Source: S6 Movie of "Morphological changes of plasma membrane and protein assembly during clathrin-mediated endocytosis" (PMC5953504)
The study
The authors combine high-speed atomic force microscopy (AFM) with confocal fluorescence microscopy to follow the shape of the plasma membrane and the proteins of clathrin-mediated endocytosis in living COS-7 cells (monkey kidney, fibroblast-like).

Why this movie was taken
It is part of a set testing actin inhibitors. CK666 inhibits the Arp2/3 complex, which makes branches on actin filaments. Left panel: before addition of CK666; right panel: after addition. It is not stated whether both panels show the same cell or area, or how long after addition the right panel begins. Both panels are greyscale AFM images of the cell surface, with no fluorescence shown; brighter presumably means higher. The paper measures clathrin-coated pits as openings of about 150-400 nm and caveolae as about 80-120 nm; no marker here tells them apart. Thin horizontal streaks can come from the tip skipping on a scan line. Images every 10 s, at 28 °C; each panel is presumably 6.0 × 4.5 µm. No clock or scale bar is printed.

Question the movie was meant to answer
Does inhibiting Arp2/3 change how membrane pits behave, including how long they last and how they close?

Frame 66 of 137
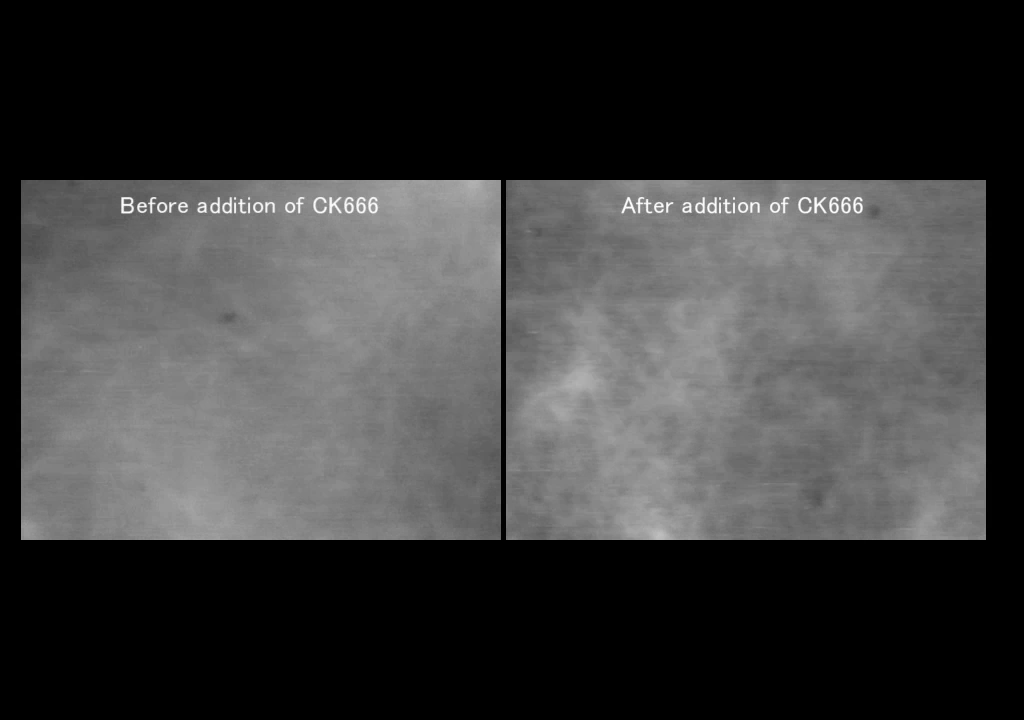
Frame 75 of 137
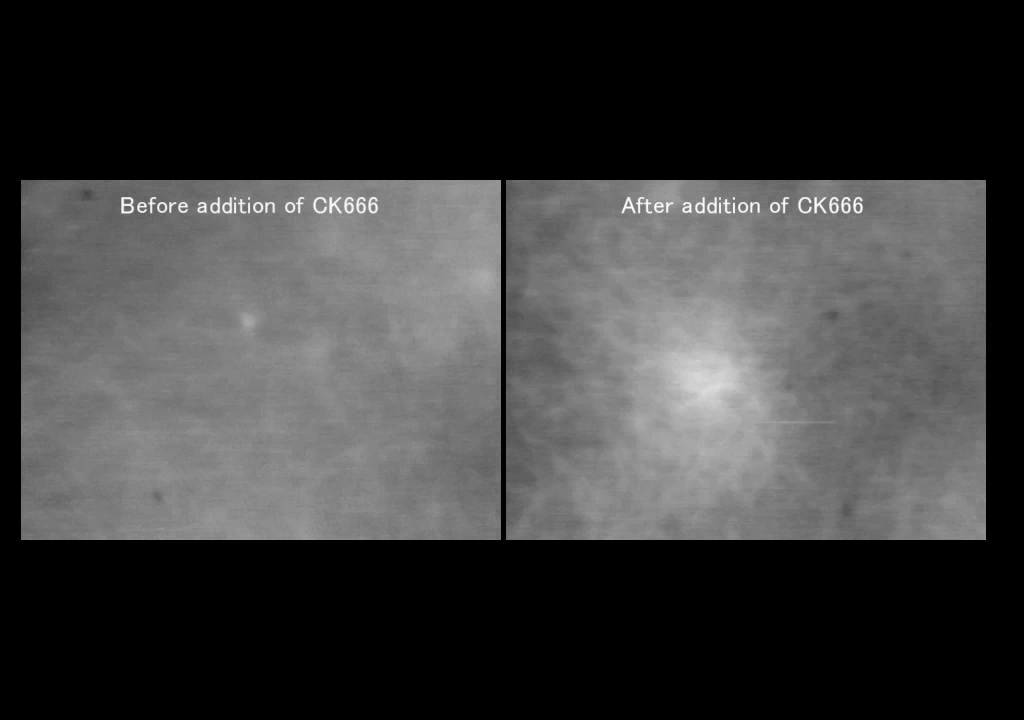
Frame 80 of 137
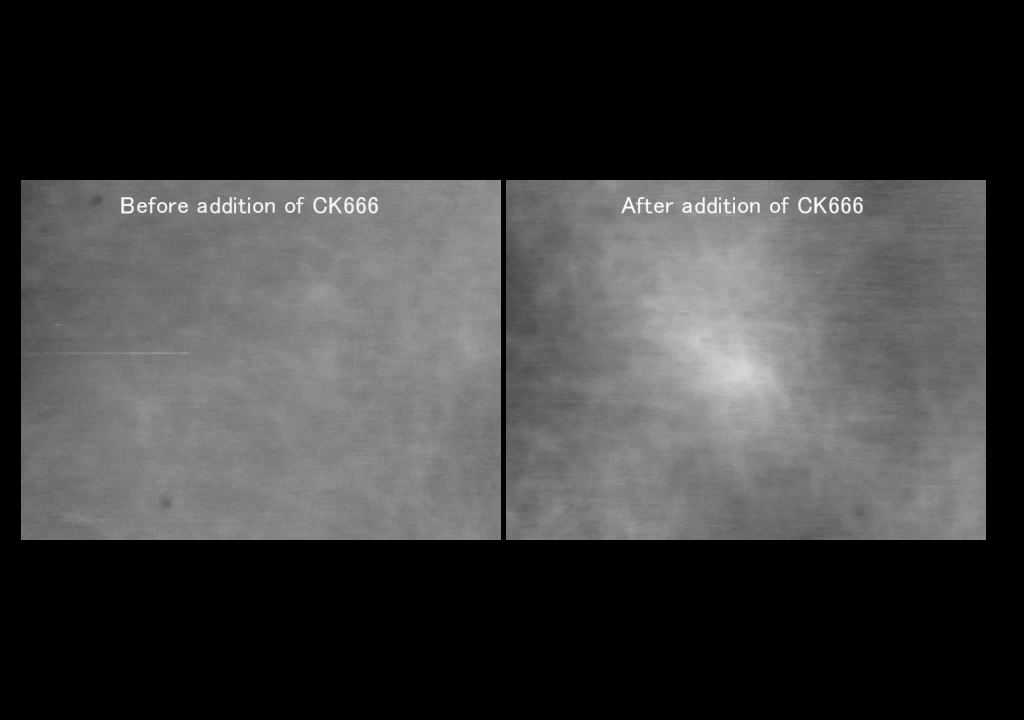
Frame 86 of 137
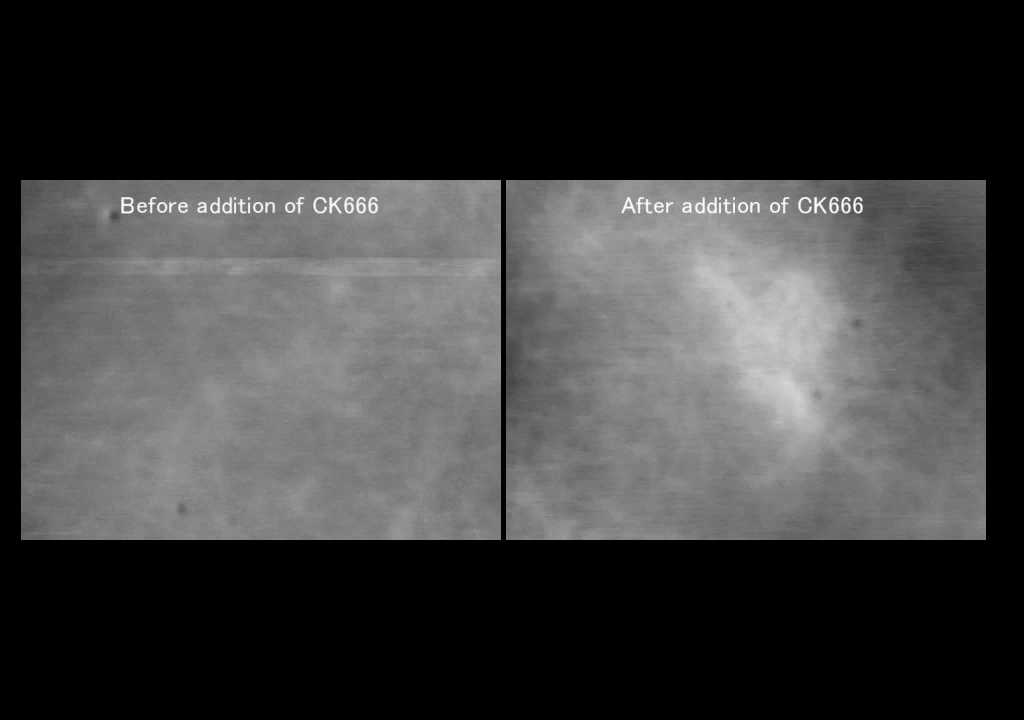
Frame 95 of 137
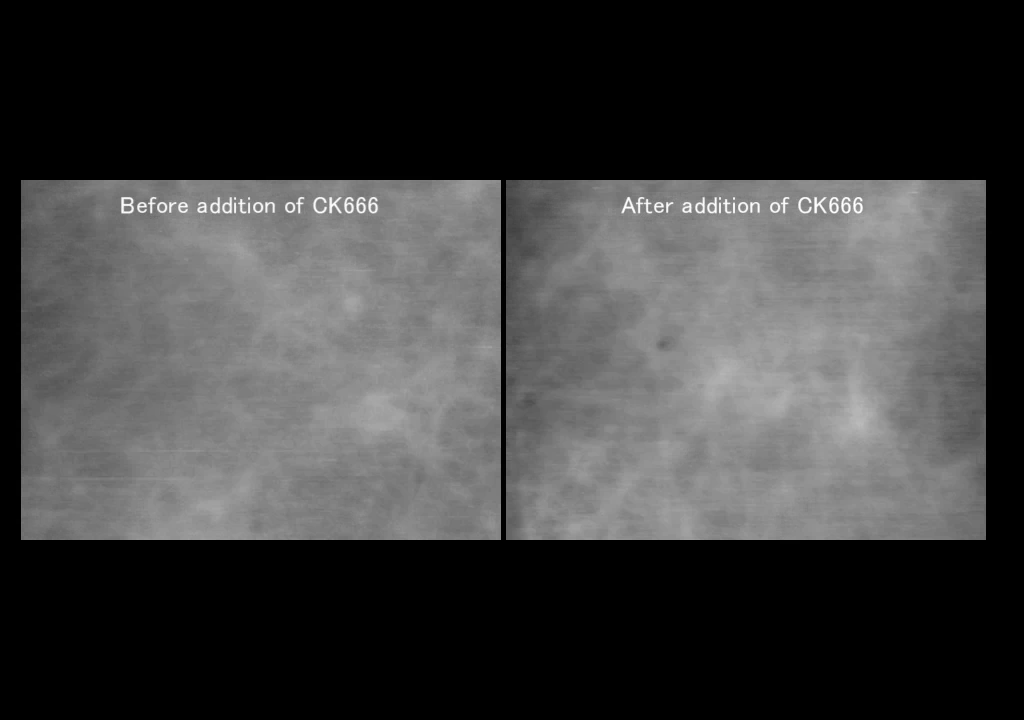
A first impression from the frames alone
With Arp2/3 inhibited, deep pits vanish within one image and an opening returns at the same site 20-50 s later. Seen: at about six sites (near frames 53-58, 71-75, 73-75, 80-81, 125-127 and 126-129) a clear opening is lost, usually within 10 s, and is back at the drift-corrected spot, often as deep as before. No untreated pit reopened at a capped site. Inference: without a branched-actin push the mouth may close without scission, so one clathrin coat could pass through several openings, and an AFM 'closure' would not equal an endocytic event. Alternatives are repeated initiation at a hotspot or intermittent tip tracking of a narrow mouth.

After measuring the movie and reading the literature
Membrane pits reopen when branched actin is blocked
With the actin-branching complex Arp2/3 blocked, 9 of 38 pit closures on the surface of one filmed area were followed by a new opening at the same spot within 20-80 seconds, an event the source paper already describes and counts.

The limits come first. This movie alone does not prove that CK666 causes re-opening: 9 of 38 eligible pit endings returned with drug against 1 of 12 without (p=0.24). It also carries no clathrin or scission marker, so the claim that one coat passes through several openings cannot be tested in it.

The event itself is real. Nine automated returns fall at five of 35 sites, 26-77 nm from the old opening after drift correction; four of those five sites opened three times. A sixth site was added by eye. Random permutation predicts 0.9 returns and a local shift predicts 0.13. The interval from last to first sighting was 20-80 s, somewhat wider than first reported.

Openings usually go quickly, though three losses have two stages, and they return shallow and deepen over 3-8 images, like first openings. A tip flickering in and out of a narrow mouth should give full depth at once. Seven of nine losses happened while another tracked pit was visible; two had no such reference, and two sites were lost in the same image.

Re-opening is not confined to the drug. I found 2 pairs among 50 eligible tracks in the uninhibited S3 movie, and above-chance re-use before and after drug in S5 and S7, with many false detections on the meshwork.

The source paper already reports all of this. It defines re-opening, plots a rise from 20% to 47% with CK666 as capping falls (Fig 7A), shows examples (S9 Fig), shows a site opening three times under cytochalasin B (Fig 6B), and discusses re-formation, re-widening and re-fusion.

On mechanism the evidence is mixed. In two of three re-openings with clathrin that I measured, clathrin fell close to background and rose again, as a new pit would; in the third it fell only from 92 to 42. None of these was under CK666. The paper's mean dip to 39% and its similar rate of reassembly favour a new pit at the same site. Unchanged numbers of new pits under actin inhibitors, and more re-opening in the dynamin-knockdown plot (Fig 8C, a check, although the Discussion says re-opening was reduced), favour incomplete scission. I lean to re-formation at about 55%.

The nearest separate paper that I opened (PMC10393992) links CK666 to loss of the closing bulge; the passages I read do not treat re-opening. Only the placement tests and depth traces are new here, so the finding is ordinary.

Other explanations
Closure without scission, the coat re-widening (the first reader's reading), about 25%: for, the partial clathrin dip in 1 of 3, Fig 6B and Fig 8C; against, near-complete dips in 2 of 3 and graded returns. Re-fusion after separation, about 10%: offered by the paper, no direct test. Intermittent tip tracking, about 7%: against, 7 of 9 losses occur with at least one other tracked pit in the frame, and returns are graded; for, two losses with no such reference and one shared loss frame. Trace/retrace and force series for these losses are not available; S4 Fig shows one 5% amplitude change altering diameter by 9% and skipping limited to 1-2 lines. Chance placement, under 3%: two nulls.

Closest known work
PMC5953504 (source, opened): same event, drug, movie and alternatives, and a triple opening under cytochalasin B. What is left as new is only a placement null and per-site depth traces for this movie. PMC10393992 (opened, passages): same group of methods in COS-7, CK666 reduces the closing bulge; the passages found do not treat re-opening. PMC2731173 and PMC9576739 (not opened, search openings only): clathrin pits versus plaques, and Arp2/3 networks at clathrin edges; neither opening mentions AFM re-opening.

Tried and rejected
Difference-of-Gaussian and Laplacian detectors failed: captions flooded the first and the second threshold was too high; the Hessian detector found the pits seen by eye. A first look at frames 52-59 on one sheet was inconclusive. An apparent untreated re-opening near the caption was one continuous pit, later capped. No repeated frames. A drug effect from this movie alone was tested and not significant. The clathrin test under CK666 cannot be run: no such movie is provided.

